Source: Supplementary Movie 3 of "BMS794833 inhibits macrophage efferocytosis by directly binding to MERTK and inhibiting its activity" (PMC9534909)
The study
The authors examine a small-molecule kinase inhibitor and the receptor kinase MERTK, and set up a live-imaging assay for efferocytosis (uptake of dying or dead cells by macrophages) using human cell lines.

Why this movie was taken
It is part of setting up the assay; no inhibitor is mentioned for this movie. Human THP-1 monocytes (50,000 per well, 96-well plate) were differentiated into macrophages with 100 nM PMA for 2 days. Human Jurkat cells, made nonviable with 50 µM cisplatin for 2 days, were stained with pHrodo Red succinimidyl ester and added at 200,000 per well. The dye is colourless at neutral pH and fluoresces red in acidic surroundings (about pH 5–6). Single panel: brightfield in grey merged with the pHrodo signal, which appears orange here. Images were taken every 1 h for 24 h from the start of coculture on an Operetta CLS imager. No clock or scale bar is visible in the frames provided.

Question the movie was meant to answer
Does the pHrodo signal change during coculture of the macrophages with nonviable Jurkat cells, and if so when and where?

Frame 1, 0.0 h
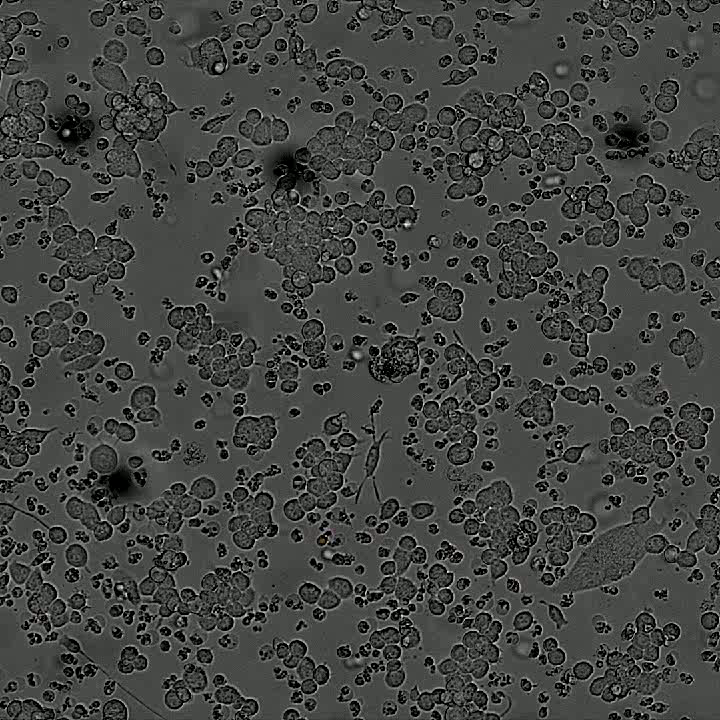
This coculture pairs scavengers with their prey. PMA has pushed THP-1 monocytes to stop dividing, stick down and become macrophage-like. They are most likely the larger, smooth-bodied cells, mostly rounded and gathered in clusters, with a few stretched into spindles or spread flat. The cisplatin-treated Jurkat cells are probably the small, dark, lobed bodies scattered between and against them, whose shrunken, fragmented outline fits apoptotic blebbing. Identity here rests on shape, since nothing labels the macrophages.

In efferocytosis generally, dying cells expose phosphatidylserine, which macrophages bind directly or through bridging proteins such as Gas6 and protein S, the ligands of MERTK. Receptor signalling drives actin to wrap the corpse into a phagosome, which proton pumps acidify as it fuses with lysosomes. pHrodo on the corpse therefore reports the late step, arrival in an acidic compartment, rather than contact or binding.

At the start, the corpses are almost uniformly dark although many already lie beside macrophages, so the dye is sitting at near-neutral pH, as expected for prey still outside. A single faint speck is the exception, and one frame cannot say whether it is an early uptake or a corpse that was already acidic. This low background lets later signal be read against it.

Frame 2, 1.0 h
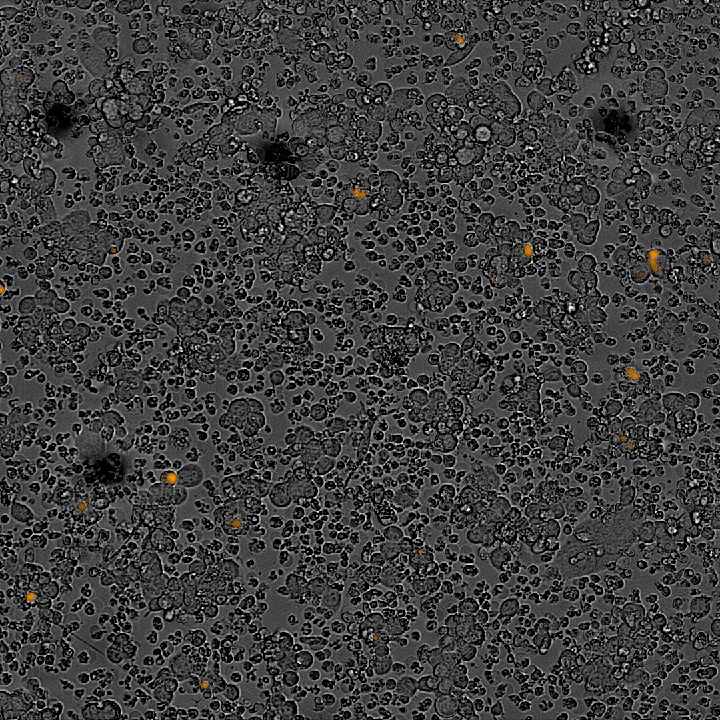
Jurkat corpses have settled from suspension onto the macrophages, and the first few now report an acidic environment. Small, dark, lobed bodies have gone from scattered to carpeting the gaps between macrophage clusters. Nonviable cells cannot multiply this fast, so sedimentation is the likely cause; in the study's recording of corpses without macrophages the floor of the well also fills over the first hours. The low starting background therefore covered only the prey that had already landed.

About fifteen pHrodo spots have appeared, several corpse-sized and many on or against larger cells. The simplest reading is that a few macrophages have already engulfed a corpse and begun acidifying the phagosome, which is plausible within an hour. Newly landed corpses that were already acidic are an unlikely source, because the corpse-only recording shows no pHrodo-positive body at any time. Nearly all the other corpses stay dark, so the medium has not acidified generally. The initial speck is no longer evident, so it offers no support for sustained uptake.

Several macrophage clusters look flatter and more granular, perhaps from spreading against prey, though overlying corpses also blur their borders.

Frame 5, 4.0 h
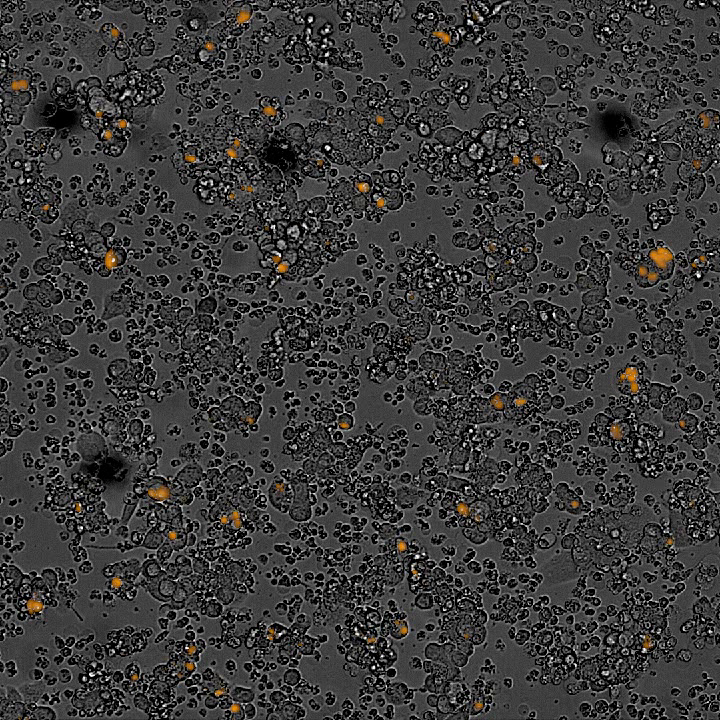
Macrophages are now taking up and acidifying prey steadily, and the most active ones do so repeatedly. pHrodo-positive sites increase hour by hour, from about fifteen to more than sixty, and their total area grows about fourfold. They lie mostly within or against macrophage clusters, while free corpses in the gaps stay dark. That pattern ties acidification to macrophage contact and argues against acidified medium.

Several early sites persist and grow. One large rounded cell goes from a single elongated patch to a merged mass plus separate corpse-sized bodies inside its outline, and a neighbour below it gains extra lobes. This growth points to added or maturing cargo. Probably these cells add new phagosomes while older ones mature and fuse. Many other macrophages remain dark, so uptake is uneven or their phagosomes have not yet acidified.

Dark corpses also pack more tightly around macrophages, leaving barer gaps. Macrophages may be tethering and gathering them, but passive clumping could contribute, since small gaps also open among corpses kept without macrophages; engulfment alone seems too limited so far.

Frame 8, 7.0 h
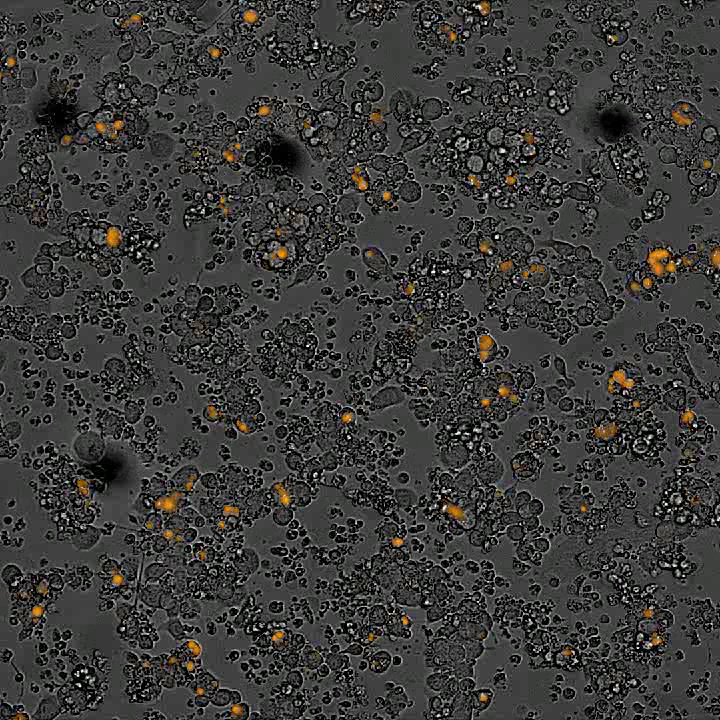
Macrophages keep taking up and acidifying corpses, both by recruiting new eaters and by adding to those already loaded. A large rounded cell near the middle of the field, dark until 5 h, carries a bright pHrodo mass by 6 h and keeps it. In a pair of adjacent macrophages, one tiny spot at 4 h becomes a patch at 5 h and signal in both cells by 6 h, so a macrophage can go from dark to clearly loaded within one or two hours.

Inside loaded cells the cargo changes form: one compact mass becomes a bright core with lobes, while other patches turn elongated or crescent-shaped. Phagosomes are probably fusing, fragmenting or being pressed aside by the nucleus, although hourly frames cannot separate this from new uptake.

Contact alone is not enough. One cluster packed with corpses stays almost dark, with only faint speckles by 7 h, so engulfment or acidification probably limits the response there. Free corpses remain dark and become sparser as clumping continues.

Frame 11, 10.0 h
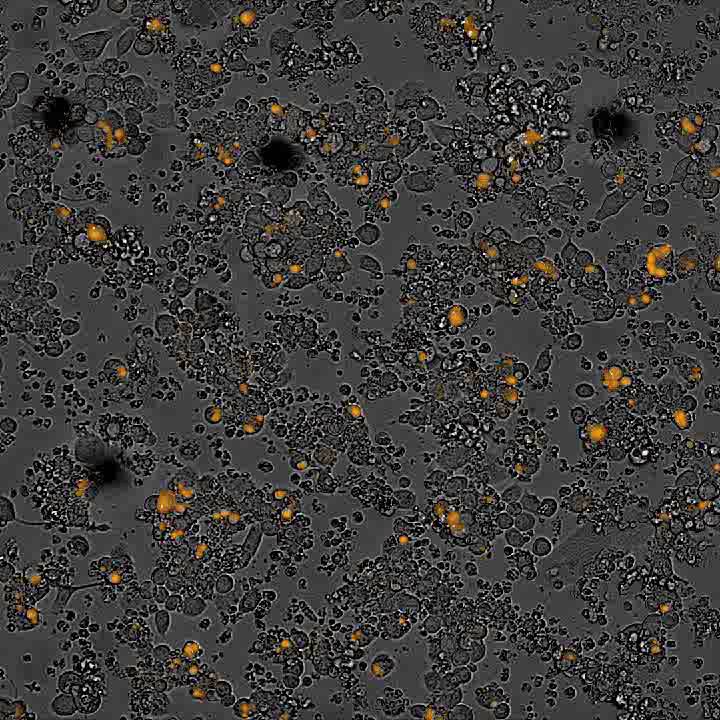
The macrophages keep loading acidified cargo at an undiminished pace while carrying and reshaping what they already hold. pHrodo-positive area grows by about half over these three hours, a gain as large in absolute terms as that of the preceding three. The loaded cell near the middle of the field moves about one and a half cell diameters in the first hour and then slows, yet keeps its pHrodo signal, as its two-lobed cargo becomes one rounded mass. Because the signal travels with the cell, its cargo is probably internal. In another heavily loaded macrophage, the merged mass opens by 8 h into a nearly closed horseshoe around a dark centre and loosens to a crescent by 10 h, which fits fused phagosomes curving around a nucleus or large vacuole. A nearby cell instead shows a merged mass resolving into separate bodies, so fusion is not the only outcome.

Recruitment also goes on: one rounded macrophage, dark at 7 h, shows a faint patch at 8 h and a clear one by 10 h. Faint signal spreads through some corpse-packed clusters, possibly from small fragments or weakly acidified phagosomes, though compression makes its fine speckle unreliable. Free corpses stay dark, so acidification remains tied to macrophages.

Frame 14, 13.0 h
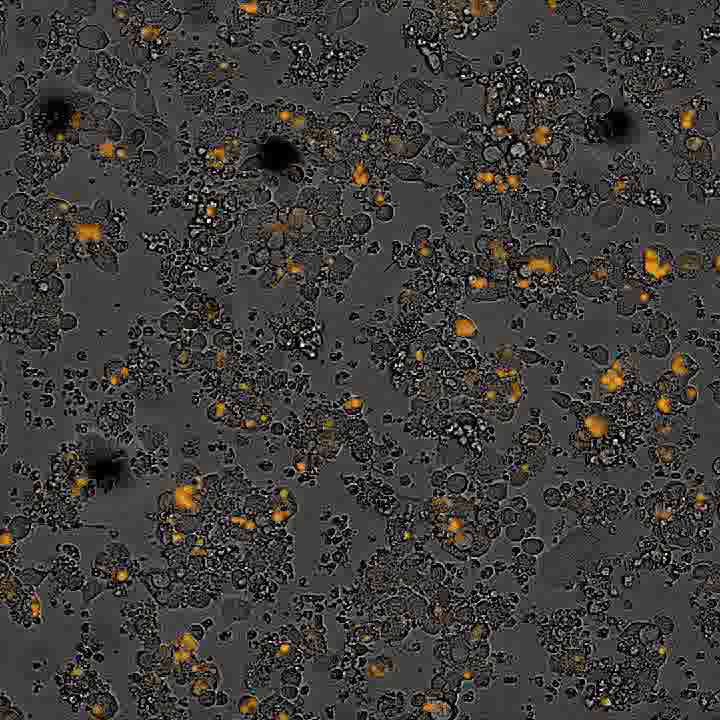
The macrophages keep adding acidified cargo, though more slowly than before, while rearranging what they already hold. pHrodo-positive area rises by about a quarter over these three hours, against about a half over the previous three, and the number of sites changes little. Much of the gain therefore probably comes from growth of sites already loaded. At the right of the field, a macrophage with only a weak patch at 10 h turns speckled, then carries a clear pHrodo mass by 12 to 13 h. Small phagosomes are probably acidifying or merging there, with further uptake possible.

The heavily loaded cell's crescent folds into an S, breaks into lobes and ends as a V. This weakens my idea that the crescent was held by a nucleus or vacuole; its phagosomes seem mobile. The mid-field carrier's cargo likewise splits into two lobes at 12 h and is compact again at 13 h.

Some sites fade: a compact spot near the top, bright through 12 h, is faint at 13 h. Its cargo may be dispersing or being degraded, or it may have left focus. Other macrophages show dim, diffuse signal, though compression limits that reading. Single free corpses, still dark, keep thinning out around the clusters, which does not happen among corpses kept without macrophages.

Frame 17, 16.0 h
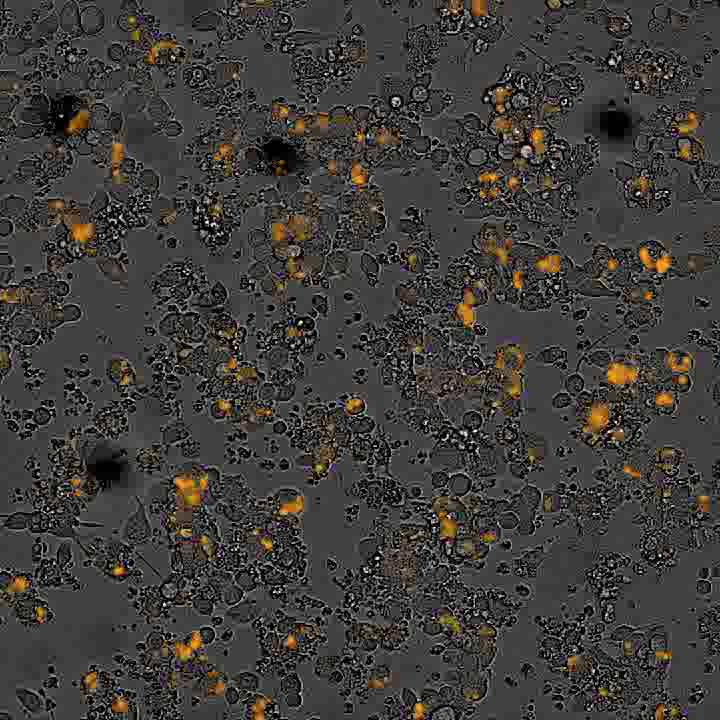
The macrophages are bringing new cells into the response, and net acidification picks up again: pHrodo-positive area grows by about a third, with nearly twice the hourly gain of the preceding three hours. In a cluster in the upper middle, weak pHrodo patches become distinct by 15 h and stronger at 16 h, and a previously dark cluster at the left edge now shows signal. Delayed engulfment or slow phagosome acidification could explain these late starts.

Loaded macrophages meanwhile repackage cargo in opposite directions. Right of centre, several lobes coalesce into one broad mass by 15 h, probably by phagosome fusion, while the heavily loaded cell's V opens into two lobes. Nearby, discrete spots give way to a ring and a dim haze. Cargo may be breaking into smaller acidic compartments there, but overlapping cells and heavy compression prevent a firm reading.

The mid-field carrier moves up against another loaded macrophage by 14 h and stays there, so its migration has paused. Whether the two exchange cargo cannot be told. Free corpses stay dark.

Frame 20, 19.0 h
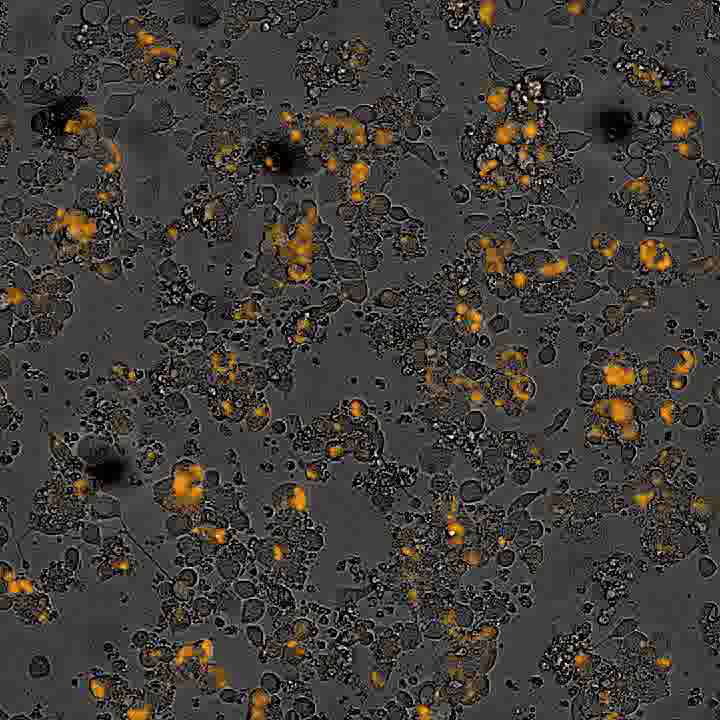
Acidification is accelerating across the macrophages. pHrodo-positive area grows by nearly two fifths over these three hours, the largest hourly gain so far, chiefly as weakly loaded clusters fill in. In the upper-middle cluster, separate patches extend into a chain of pHrodo-positive bodies, consistent with further uptake or late acidification of corpses taken up earlier. A hazy cluster right of centre shows discrete spots by 19 h, so dim cargo may be fusing or acidifying further.

Loaded cells also spread cargo through their interiors. In the heavily loaded cell, two lobes become several by 17 h and an open ring around a dark centre by 19 h. Its neighbour goes from one spot to a partial ring. Phagosomes are probably arranging themselves around a nucleus or large vacuole, which partly revives the idea I weakened at 13 h, although dark, unacidified cargo could also fill the centre.

Loss continues too: below the heavily loaded cell, a compact spot dims from 17 h to a faint haze, perhaps through degradation or dispersal. Some spread macrophages remain dark beside loaded ones, and free corpses stay dark, so acidification is still cell-associated and uneven.

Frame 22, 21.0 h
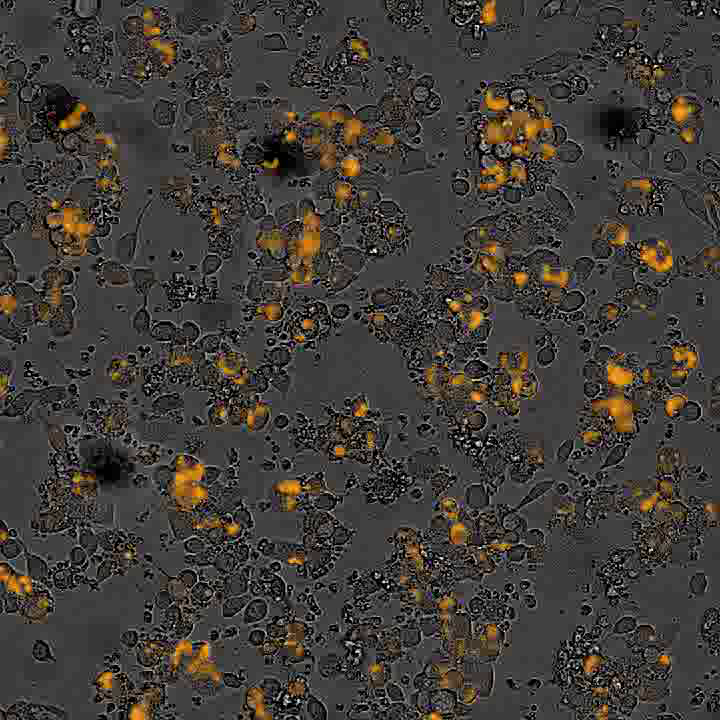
The macrophages keep acidifying cargo at a fast pace late in the coculture: pHrodo-positive area rises by about a fifth in two hours, unevenly across cells. The clearest gain is in the large upper-right cluster, where separate pHrodo bodies expand into broader, partly joined patches. A compact mass at its top edge is drawn out into a crescent by 20 h, which is reshaping rather than new uptake. Refractile bodies change place within this cluster from hour to hour, so their shifts do not by themselves show engulfment.

The heavily loaded cell keeps its open ring, supporting a lasting obstacle such as a nucleus, vacuole or unacidified cargo. Its neighbour's ring instead collapses to one side by 20 h, so phagosome arrangement there is transient. Left of these two cells, a broad patch dims and separates into smaller spots, probably through fragmentation or degradation. A small site near the top that was already positive at 18 h fades and brightens again, so single-site changes over an hour are weak evidence of recruitment. Free corpses and several spindle-shaped macrophages remain dark.

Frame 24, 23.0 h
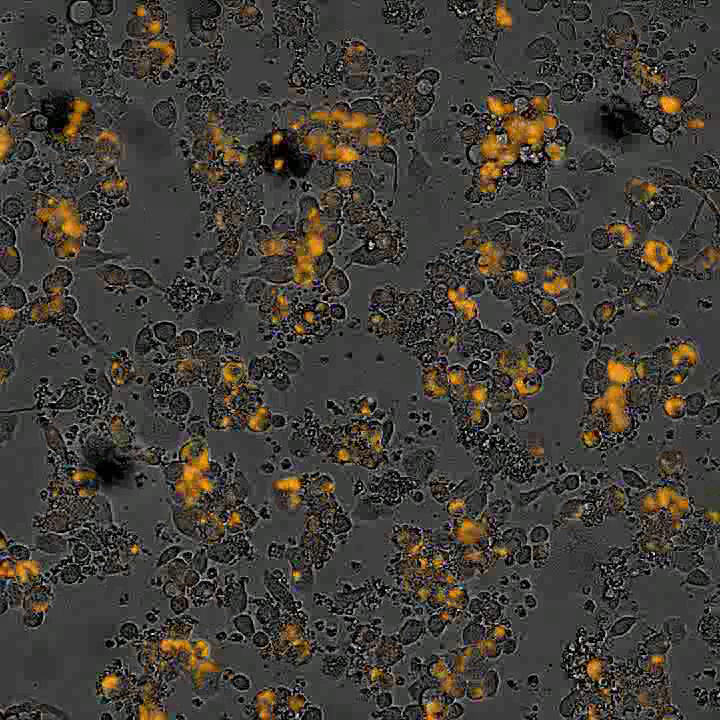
The macrophages are still building and remodelling acidified cargo near the end of the day, with no plateau: pHrodo-positive area rises by nearly a fifth more in two hours. In the lower-middle clusters, weak patches give way to many distinct pHrodo spots by 23 h. New uptake or acidification of small phagosomes probably adds signal there, although lighter compression from 22 h also sharpens spots that were already present. In the upper-middle cluster, by contrast, separate bodies join into broader bands, consistent with phagosome fusion or crowding.

The heavily loaded cell still keeps its ring, now with a clear dark centre, while its neighbour's signal reopens into a partial ring at 22 h and returns to a crescent, so its phagosomes remain mobile. Lower left, a broad merged mass separates into lobes.

Refractile bodies remain in the upper-right cluster while the signal around them broadens, so some of the material gathered there is not acidified. Free corpses and many macrophages stay dark, so acidification remains local rather than medium-wide.

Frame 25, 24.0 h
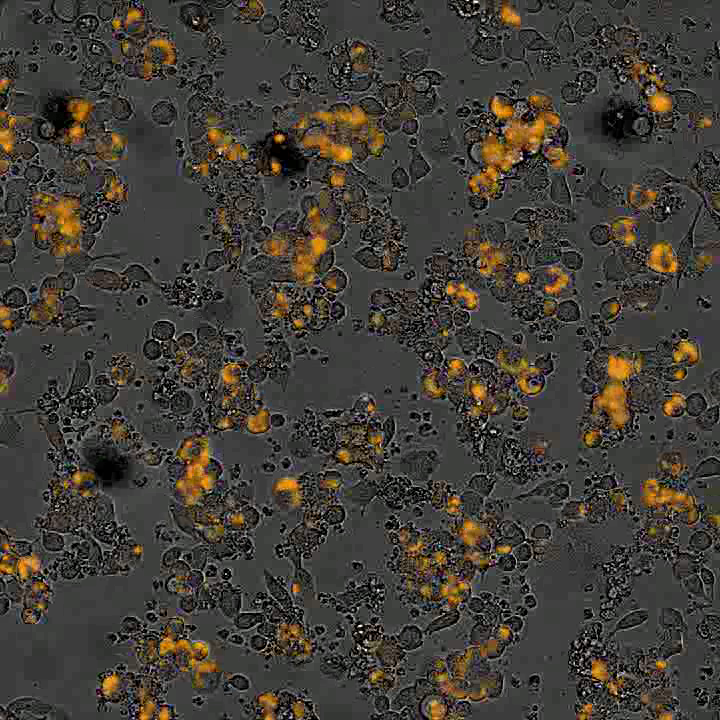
In the last hour the macrophages are still gaining acidified cargo while rearranging it. pHrodo-positive area rises by about an eighth, one of the largest hourly gains of the day, mostly within and beside clusters already loaded, with few isolated new sites. There is no sign of a plateau. Several cells redistribute signal around a dark interior: right of centre a lobed mass opens into a C-shape, near the upper left a crescent closes into a near-ring, and at the lower edge of the upper-right cluster a patchy mass becomes ring-like. Phagosomes are probably moving around a nucleus, vacuole or unacidified cargo. The heavily loaded cell keeps its ring, but the dark centre narrows, so whatever fills it is not rigidly fixed. Its neighbour's crescent separates into bodies around the cell.

Over the day, pHrodo signal rose from almost nothing to about 9% of the field, all but confined to macrophages and their clusters, while free corpses stayed dark. In the study's companion recordings, corpses without macrophages stay dark for 24 h and viable Jurkat cells with macrophages reach less than 0.5%. This fits efferocytosis followed by phagosome acidification. Without an uptake block or macrophage marker, engulfment remains inferred, and persistently dark macrophages show that the response is uneven.

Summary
The PMA-differentiated macrophages appear to capture cisplatin-killed Jurkat corpses, engulf them and acidify the phagosomes, the late step that pHrodo reports. At 0 h nearly every corpse was dark, including those beside macrophages. Corpses settled within the first hour, and about fifteen acidic sites appeared by 1 h. There were more than sixty by 4 h and more than eighty by 7 h, mostly in or against macrophage clusters, as new cells became loaded and loaded cells gained cargo. One loaded macrophage carried its signal as it moved about one and a half cell diameters between 7 and 8 h, supporting internal cargo. From about 7 h, loaded cells also reshaped their cargo into lobes, crescents and rings, probably as phagosomes fused, divided and moved. Net acidification slowed from 10 to 13 h and then accelerated: pHrodo-positive area was about 3% of the field at 13 h, 5.5% at 19 h and 9% at 24 h, although some single sites faded. Meanwhile corpses gathered around macrophages and the gaps cleared. Many macrophages and the remaining free corpses stayed dark.

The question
Yes, pHrodo signal changes. It is almost absent at 0 h, appears by 1 h, rises at a fairly steady rate to about 13 h, then climbs faster to 24 h without a plateau. It arises mainly in or against macrophage clusters, while free corpses stay dark, which argues against medium-wide acidification. The study's companion recordings strengthen this: the same kind of corpses without macrophages show no signal for 24 h, and viable Jurkat cells with THP-1 macrophages reach less than 0.5% of the field, roughly a twentieth of this movie's value. The signal therefore needs macrophages and is far stronger with nonviable prey. Each is a single field, and matched display settings are assumed. Engulfment itself is still inferred, from cargo growth within cells (1 to 4 h) and signal moving with a cell (7 to 8 h), because there is no macrophage marker or uptake block.

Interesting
First, macrophages respond unequally: some load repeatedly from 1 to 4 h, while others stay dark at 24 h. This could reflect incomplete differentiation, differing receptor levels or chance contact. Macrophages in fly embryos also differ widely in corpse burden [PMC7612538]. I am confident of the unevenness, not its cause. Track single cells, then stain for MERTK and differentiation markers.

Second, corpses gather around macrophages without all becoming acidic; one packed cluster was almost dark at 7 h. Corpses kept alone stay spread out after the first hours, so passive clumping is unlikely to explain the later clearing of gaps. Viable Jurkat cells also sit in packed clusters with macrophages yet give little signal, so gathering and acidification look like separate steps. Confidence is moderate. Use cytochalasin D to block engulfment and bafilomycin A1 to block acidification, with a pH-insensitive corpse dye alongside pHrodo.

Third, pHrodo-positive area triples between 13 and 24 h instead of levelling off as free corpses thin out. Macrophages may be engulfing the corpses they gathered earlier, phagosomes may be acidifying further, or spreading cargo may enlarge the area without new uptake. In fly macrophages, high corpse burden eventually increases corpse acidification [PMC7612538]. I am confident of the rise, unsure of the mechanism. Image confocally every few minutes with LAMP1 and membrane labels, wash free corpses away at 13 h, and see whether signal still grows.

